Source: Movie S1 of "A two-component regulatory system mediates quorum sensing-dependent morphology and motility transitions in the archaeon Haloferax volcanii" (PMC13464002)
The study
The authors study how this salt-loving archaeon, which can be a motile rod or a non-motile disk, responds to a secreted signal that builds up with cell density. They delete three neighbouring genes: qarA (predicted DNA-binding response regulator), qarB (predicted histidine kinase) and qarC (predicted standalone response regulator).

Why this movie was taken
To look at swimming of individual cells in liquid. Wild type and the deletion mutants were grown to early-log phase, diluted in pre-heated motility buffer (1:5 for wild type and ΔqarA, 1:2 for ΔqarB and ΔqarC, so cell numbers in view are not directly comparable), sealed in chambers about 200 µm high and filmed near the bottom coverslip. Brightfield, 20x objective, 5 frames per second for 5 min; processed and tracked in FIJI/TrackMate. After a title card, the strain name is printed above the image; the last clip is labelled ΔqarC. Cyan dots and lines appear to be tracking overlays for cells and their recent paths (not explained in the caption). Clock in minutes:seconds; played at 30x real time. Scale bar 20 µm.

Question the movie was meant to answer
How do individual cells of each strain move in liquid, and do the strains differ?

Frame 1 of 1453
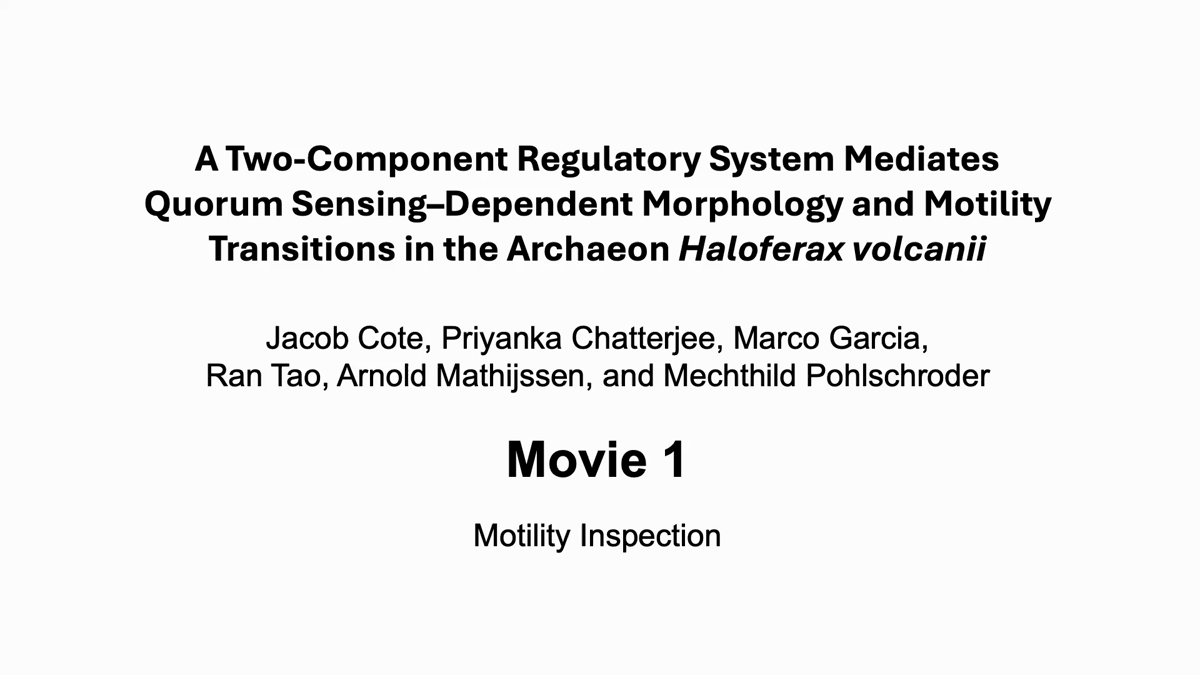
Haloferax volcanii swims by rotating archaella, surface filaments built from type IV pilin-like subunits and turned by an ATP-driven motor, unlike the ion-driven bacterial flagellum. In other work, early-log cells are mostly motile rods; as the culture grows denser, they become non-motile disks, and a secreted signal contributes to that switch.

The three qar genes look like parts of a relay that could read this signal. QarB, the predicted histidine kinase, would pass phosphate to a response regulator. QarA could then change transcription through its DNA-binding domain, whereas QarC, predicted to stand alone, probably acts through protein contacts or as a phosphate sink. These roles are inferred from sequence.

The experiment asks whether early-log cells lacking each component still swim. Archaellum-driven cells should make directed runs with turns or reversals, while cells without working archaella should only jiggle by Brownian motion, or drift together if the fluid flows. A lack of swimming alone would not distinguish missing archaella from a stalled motor or an early switch to disks.

No cells are in view yet: this is the title card, so it shows nothing about the state of any strain. Its title gives the authors' conclusion, which the clips have still to support.

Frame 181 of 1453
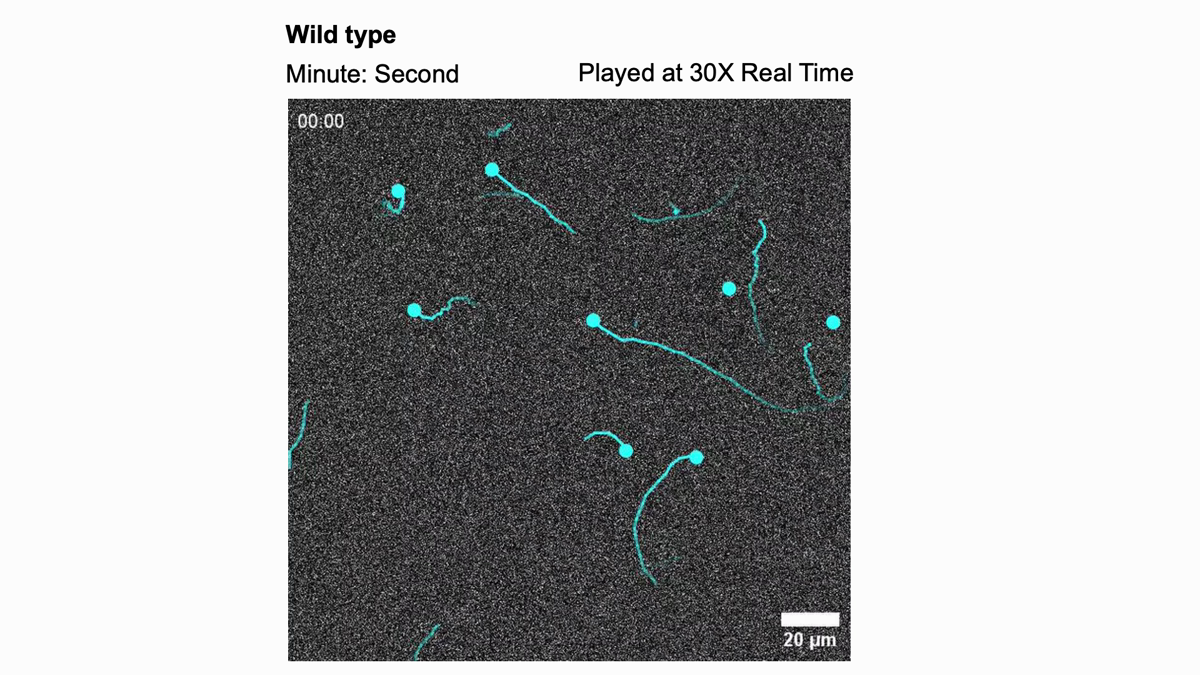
Wild-type cells appear to swim under their own power, so early-log archaella are probably assembled and turning in at least part of this population. No cell has moved yet, but several have smooth, gently curved tracks tens of micrometres long, the longest roughly 90-100 µm. These tracks run in different directions, which argues against shared flow, and their persistence is hard to explain by Brownian motion. The gradual bends probably reflect rotational diffusion or drag near the coverslip, while the sharper kinks could be reorientations or links made by the tracker.

The cells are not uniform: one has only a short hooked track and another a wavy one, perhaps through frequent turning or weak propulsion. Because the lines already exist at 00:00, they may show movement beyond this moment, so a line without a dot need not mark a cell that has left, nor a dot without a line a new arrival.

Speed and direction of travel cannot be read yet, because the clock stands at 00:00. Cell shape is also unresolved, so rod form remains an inference.

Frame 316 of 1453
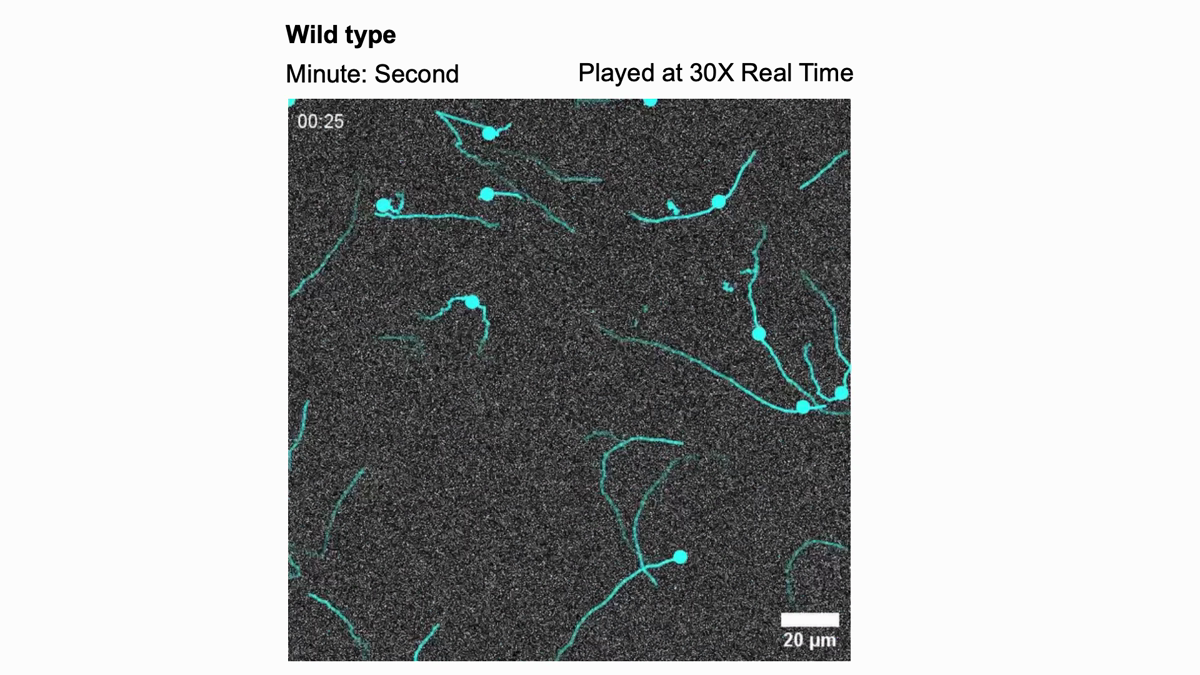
Wild-type cells keep swimming, and their speed can now be estimated: the cell on the longest central path covers roughly 80 µm in 25 s, about 3 µm/s if the tracker has followed one cell. In other work wild-type cells of this species swam at about 2.2 and 4.2 µm/s, probably forward and reverse (PMC6509185), so this is a normal rate, and sustained progress at it needs turning archaella.

Cells advance along lines already drawn at 00:00, so the overlay shows upcoming as well as past positions.

Directions stay mixed, again arguing against flow. One track near the upper edge doubles back at an acute angle, but the cell on it has so far only jiggled at the start of a ruler-straight leg. That leg may prove to be a reversal, perhaps from the archaellar motor switching rotation, or a tracker link between two cells. Elsewhere, two compact, tangled tracks among the long ones show almost no net travel. They probably represent jiggling, non-propelled cells, though tracked debris is possible. Motility is therefore common here but perhaps not universal.

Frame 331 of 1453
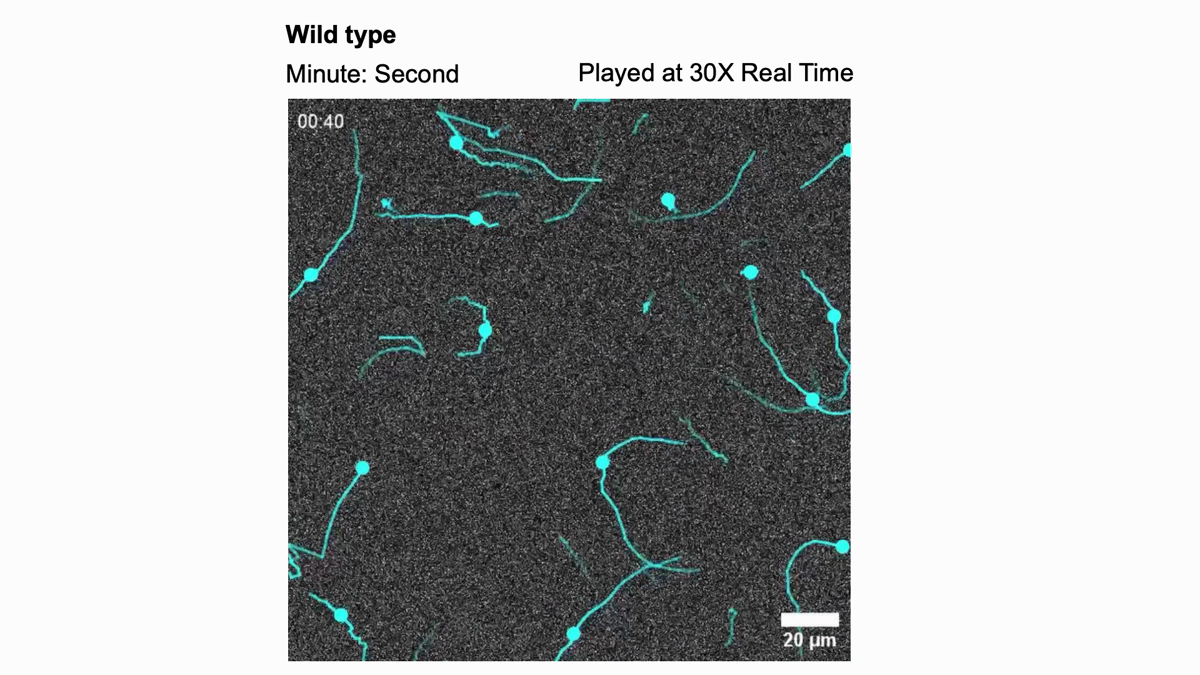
Wild-type cells keep swimming at different speeds, as expected if each is driven by its own archaella. The cell crossing the lower centre covers about 45 µm in 15 s, roughly 3 µm/s, while a cell on a tight bend left of centre manages under 1 µm/s. Near the right edge two neighbours travel in opposite directions, and at upper left one cell runs off beside another that only jiggles, so shared flow cannot explain the motion.

The acute turn flagged earlier now plays out, but it is probably not a swim. The cell jiggles within a few micrometres until about 00:31, then its marker crosses a ruler-straight leg of about 17 µm and is past the apex by 00:34. That is at least 5 µm/s, well above the vigorous swimmers here, and the marker then creeps away slowly on the other arm. The tracker has more likely joined two slow cells than caught a reversal.

Some tracks begin or end mid-field, probably as cells cross the focal layer of the deep chamber. Two other tracked objects stay almost in place, consistent with unpropelled cells or debris.

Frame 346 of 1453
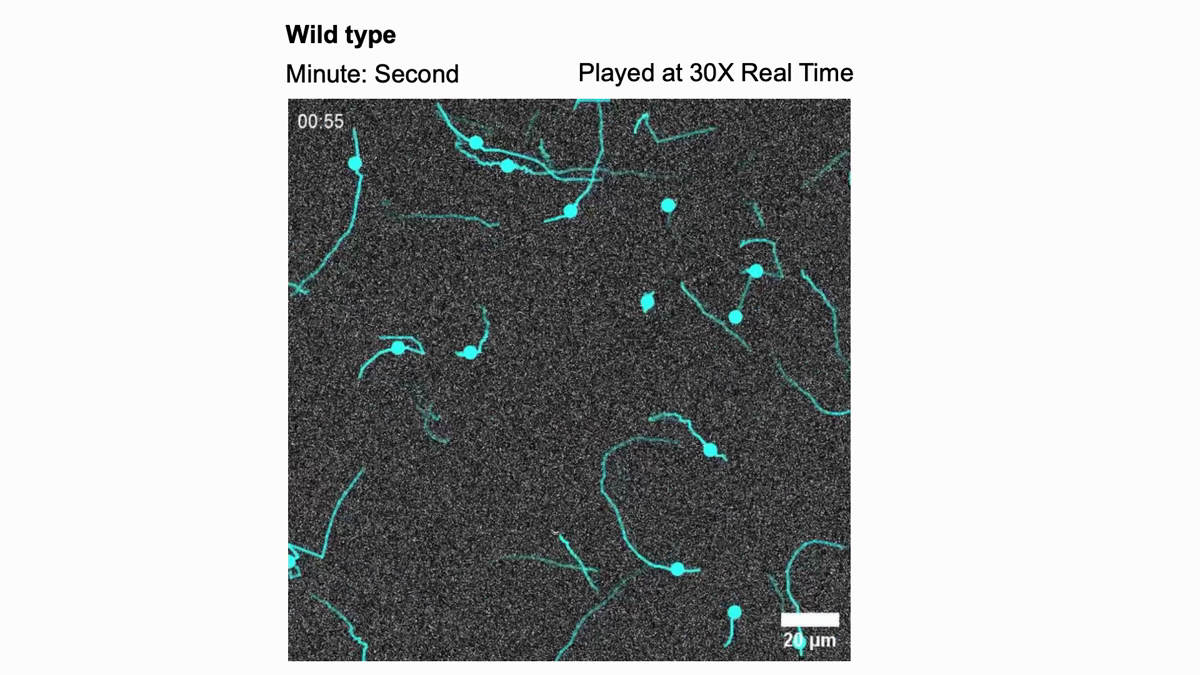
Wild-type cells are still propelling themselves individually. The clearest evidence is a pair near the upper edge that pass within a few micrometres of each other in opposite directions, one at about 3 µm/s and its more wobbly neighbour at about 1.2 µm/s. Flow could not do this, so the difference probably lies in the cells: archaella number, motor output, body shape or distance from the coverslip. The cell on the large lower-central curve covers about 50 µm in 15 s, again near 3 µm/s.

Left of centre, a cell runs about 10 µm, meets a sharp tip after 00:49 and is heading back by 00:55. This fits a motor reversal, though the marker is missing at 00:51, so the turn itself is not continuously tracked.

Two objects in the upper right shift only 1–2 µm in the same 15 s. Diffusion alone could account for that; they may be unpropelled cells, cells stuck to the coverslip, perhaps by pili, or debris.

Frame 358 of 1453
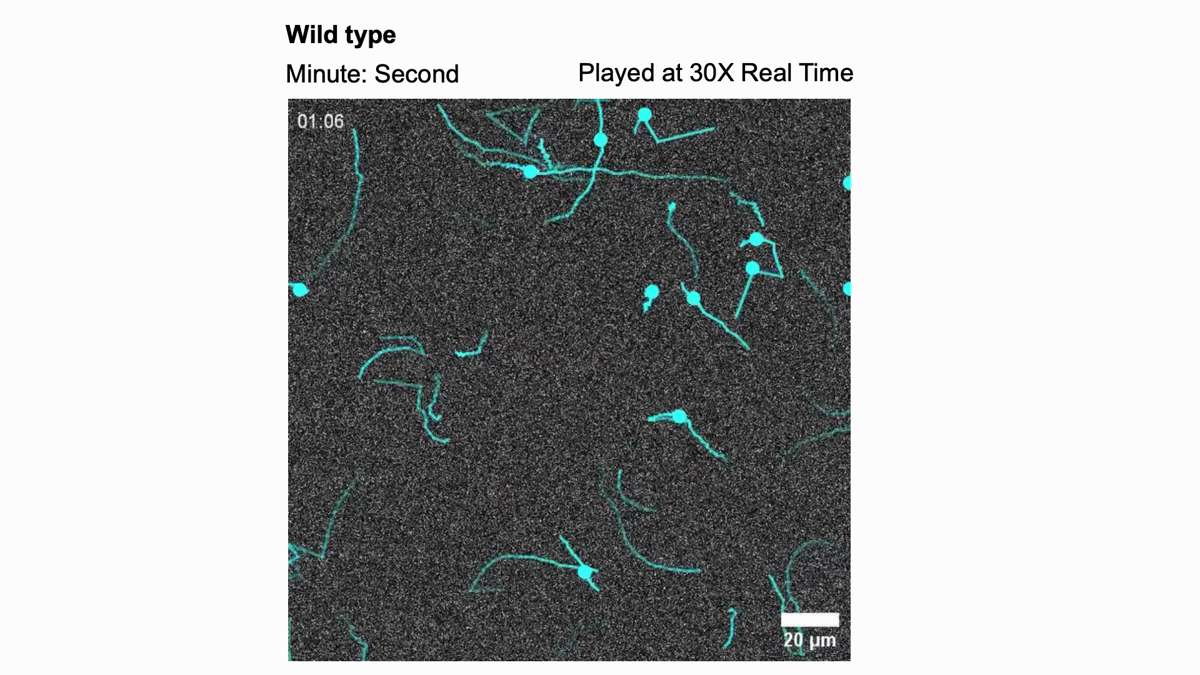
Wild-type cells keep propelling themselves, and their progress varies within single runs as well as between cells. The cell about to pass beyond its slow, wobbly neighbour covers about 26 µm in 11 s, apparently quickening from roughly 1.5 to 3 µm/s, while that neighbour makes only about 8 µm, less than before. Changing motor output or movement in depth could explain this; a flat projection cannot separate them.

The cell that turned back at the sharp tip runs another 10 µm or so away from it by 00:58, at about 3 µm/s. That sustained return strengthens the case for a reversal over a brief jiggle.

One object I suggested might be stuck hardly moves until 01:01, then shifts about 4 µm by 01:06, so firm attachment is less likely. Weak propulsion or diffusion remains possible.

Some ruler-straight, sharp-cornered tracks may be tracker links across missed detections, so not every corner is a real turn.

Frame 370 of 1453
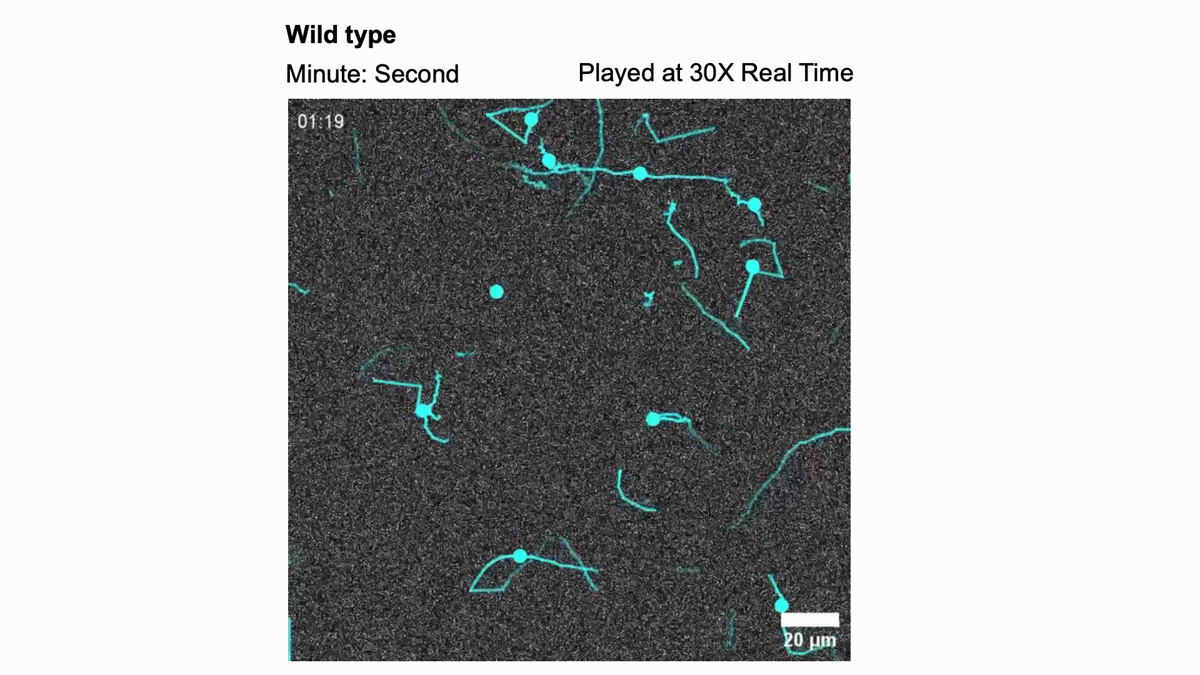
Wild-type cells can apparently change their thrust within one run. The slow, wobbly cell near the top, which had advanced only about 0.7 µm/s along a jagged path, moves off at about 01:06 along a nearly straight line and covers about 38 µm in 13 s, at 2.5-3.3 µm/s. If the tracker has followed one cell, its archaella went from weak or interrupted to sustained rotation. However, another slow, jagged cell is detected within about 8 µm of the starting point by 01:13, so a fast passer-by may have taken over the track.

A second cell, heading obliquely the other way across the field's depth, makes about 23 µm in 7 s, and the lower-central cell travels back at about 2.7 µm/s after 01:10, so three directions share one common speed. That suggests a typical motor output for vigorous swimmers.

Slower cells persist beside them, advancing at only 0.6-0.8 µm/s along jagged paths, probably weakly propelled with diffusion adding the jitter. Near the centre, one cell runs about 11 µm, halts by 01:15 and has edged back under 2 µm by 01:19; a reversal is possible but not yet established.

One upper-right object stays within about 1-2 µm throughout, although its track includes a long straight leg, so that leg may be a tracker link and not swimming. Left of centre, two markers draw together and only one remains, so those identities are uncertain.

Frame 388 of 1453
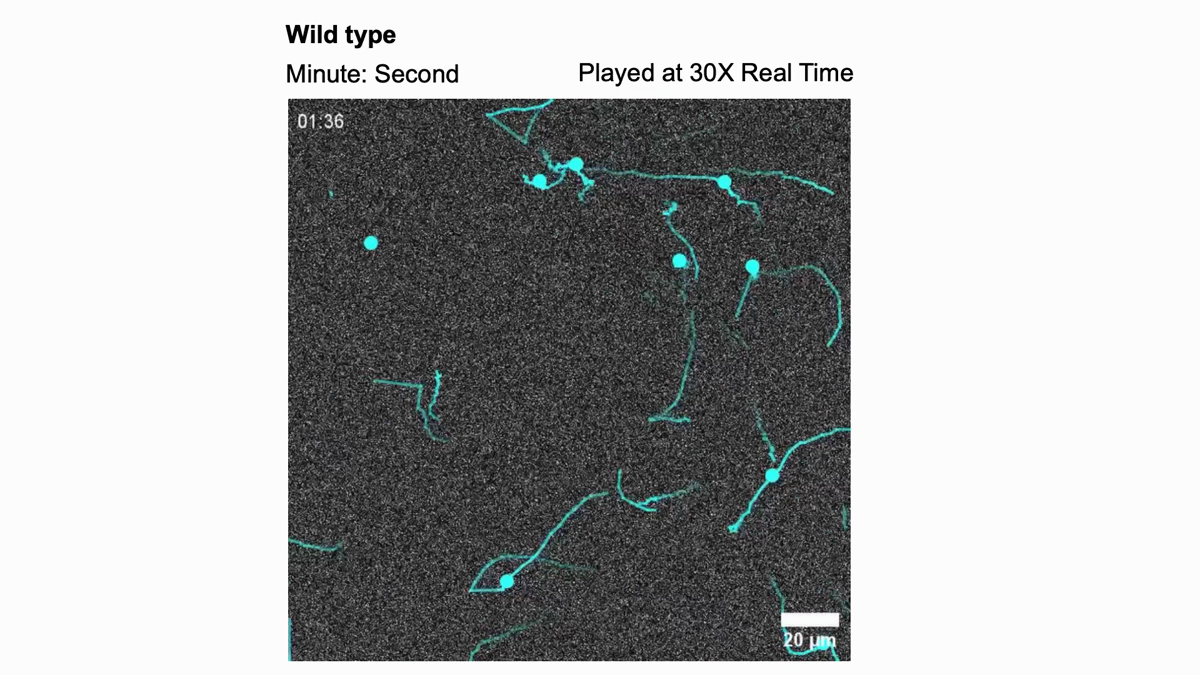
Wild-type cells can evidently stop, turn and regain full thrust. The central cell I had only suspected of reversing runs back about 12 µm between 01:19 and 01:25, at roughly 2 µm/s, almost along its incoming path. An archaellar motor switching rotation is the likely cause, because Brownian jostling would seldom send a cell straight back that far. Other vigorous swimmers keep to the common speed in different directions: one enters from the right edge and covers about 32 µm in 11 s, another rounds the lower arc at about 2.6 µm/s. Beside them, the wobbly cell near the top again advances only about 0.6 µm/s, and the object on the far right barely moves.

The two markers left of centre reappear together at 01:21, so they had probably just overlapped. By contrast, the lower-central marker vanishes after 01:21 and returns by 01:34 on a new arm, so that sharp corner may join two different cells.

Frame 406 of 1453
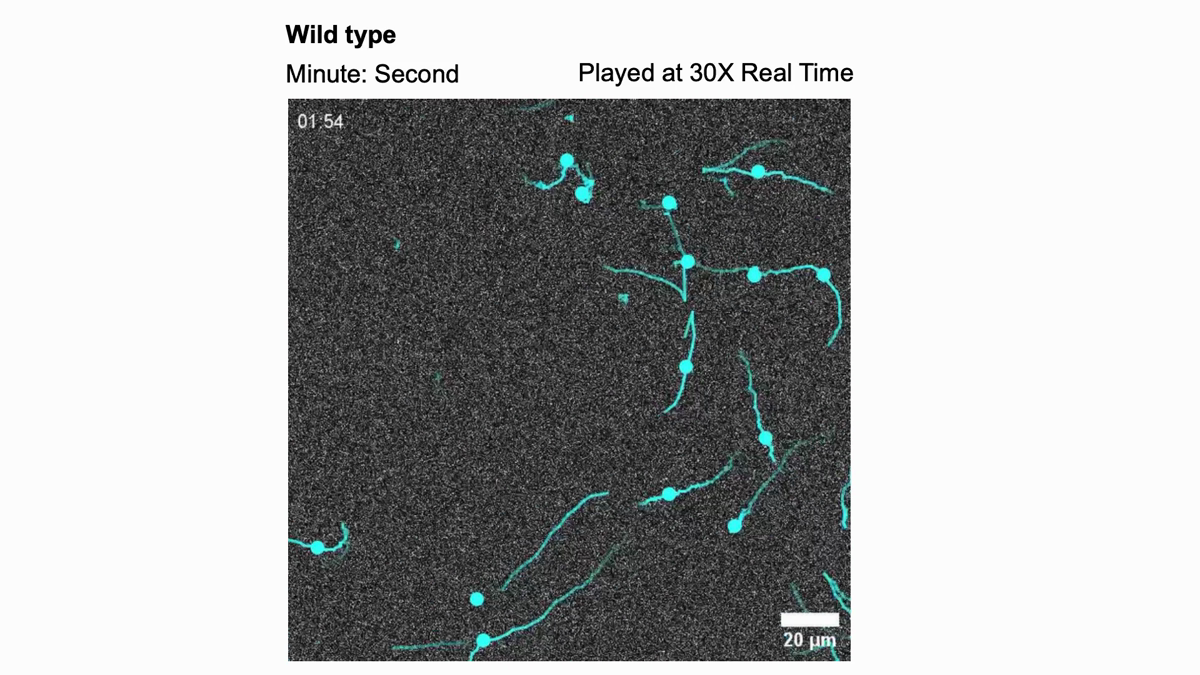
Wild-type cells can stop as well as swim. One lower-right cell runs about 18 µm in 7 s, near 2.6 µm/s, slows over a further 4 µm or so, then stays within about 2 µm from 01:45 to 01:54. A paused archaellar motor or brief contact with the coverslip could explain the halt, and the frames cannot separate them. It does suggest that some near-stationary objects I took for unpropelled cells or debris may be swimmers caught in a pause. The object toward the right edge, still within 2-3 µm of its place after 18 s, remains unresolved.

Other cells keep up vigorous thrust: the lower-central cell covers about 41 µm in 13 s (3.1 µm/s), then its track ends mid-field, perhaps as it leaves focus, and another climbs the central path at about 3 µm/s. New arrivals from the left and right edges head in opposing directions at roughly 2 µm/s, again ruling out shared flow. Between these extremes, a wavering lower-central cell makes only 0.8 µm/s, so wild-type speed looks graded, not simply on or off.

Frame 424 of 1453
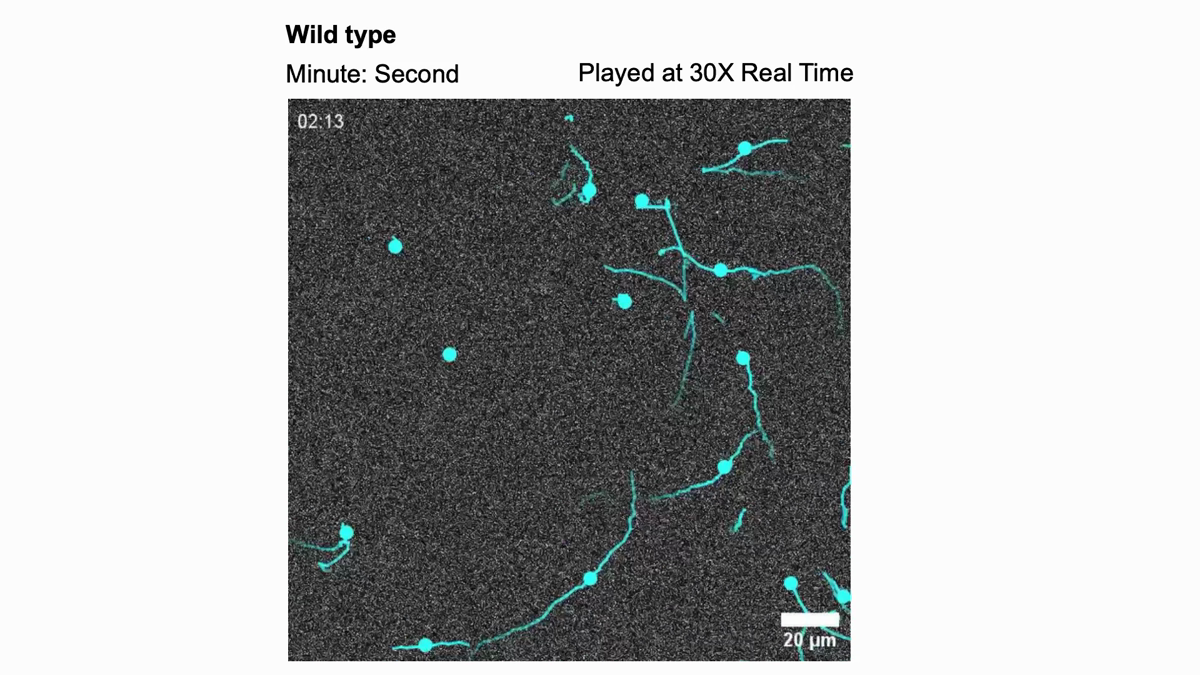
Wild-type cells are still swimming and turning, and one near the upper right gives a convincing reversal. It travels about 19 µm at 1.6 µm/s, reaches a sharp tip at about 02:06, then leaves along a separate arm at about 2.3 µm/s. A switch in archaellar rotation probably reversed its thrust, because jostling would not sustain a 15 µm return, although its marker is missing at 02:04.

The apparent turn on the central path cannot be read so simply. The climbing cell nears the corner at 01:58, and by 02:00 a stationary neighbour's track has jumped down about 13 µm to meet it. The climber may have continued smoothly onto the left-curving path at its usual 3 µm/s or so, with the tracker swapping identities. But at 02:00 a second marker sits on the climber's own track, about 5 µm back from the corner, so a brief reversal with another cell on the curve is also possible.

The paused lower-right cell does not resume its run. It creeps back about 6 µm by 02:06 and is then lost, consistent with weak thrust or diffusion but not firm attachment. The large-arc swimmer holds about 2.3 µm/s, while wavering cells make 1.1-1.5 µm/s, again a graded spread.

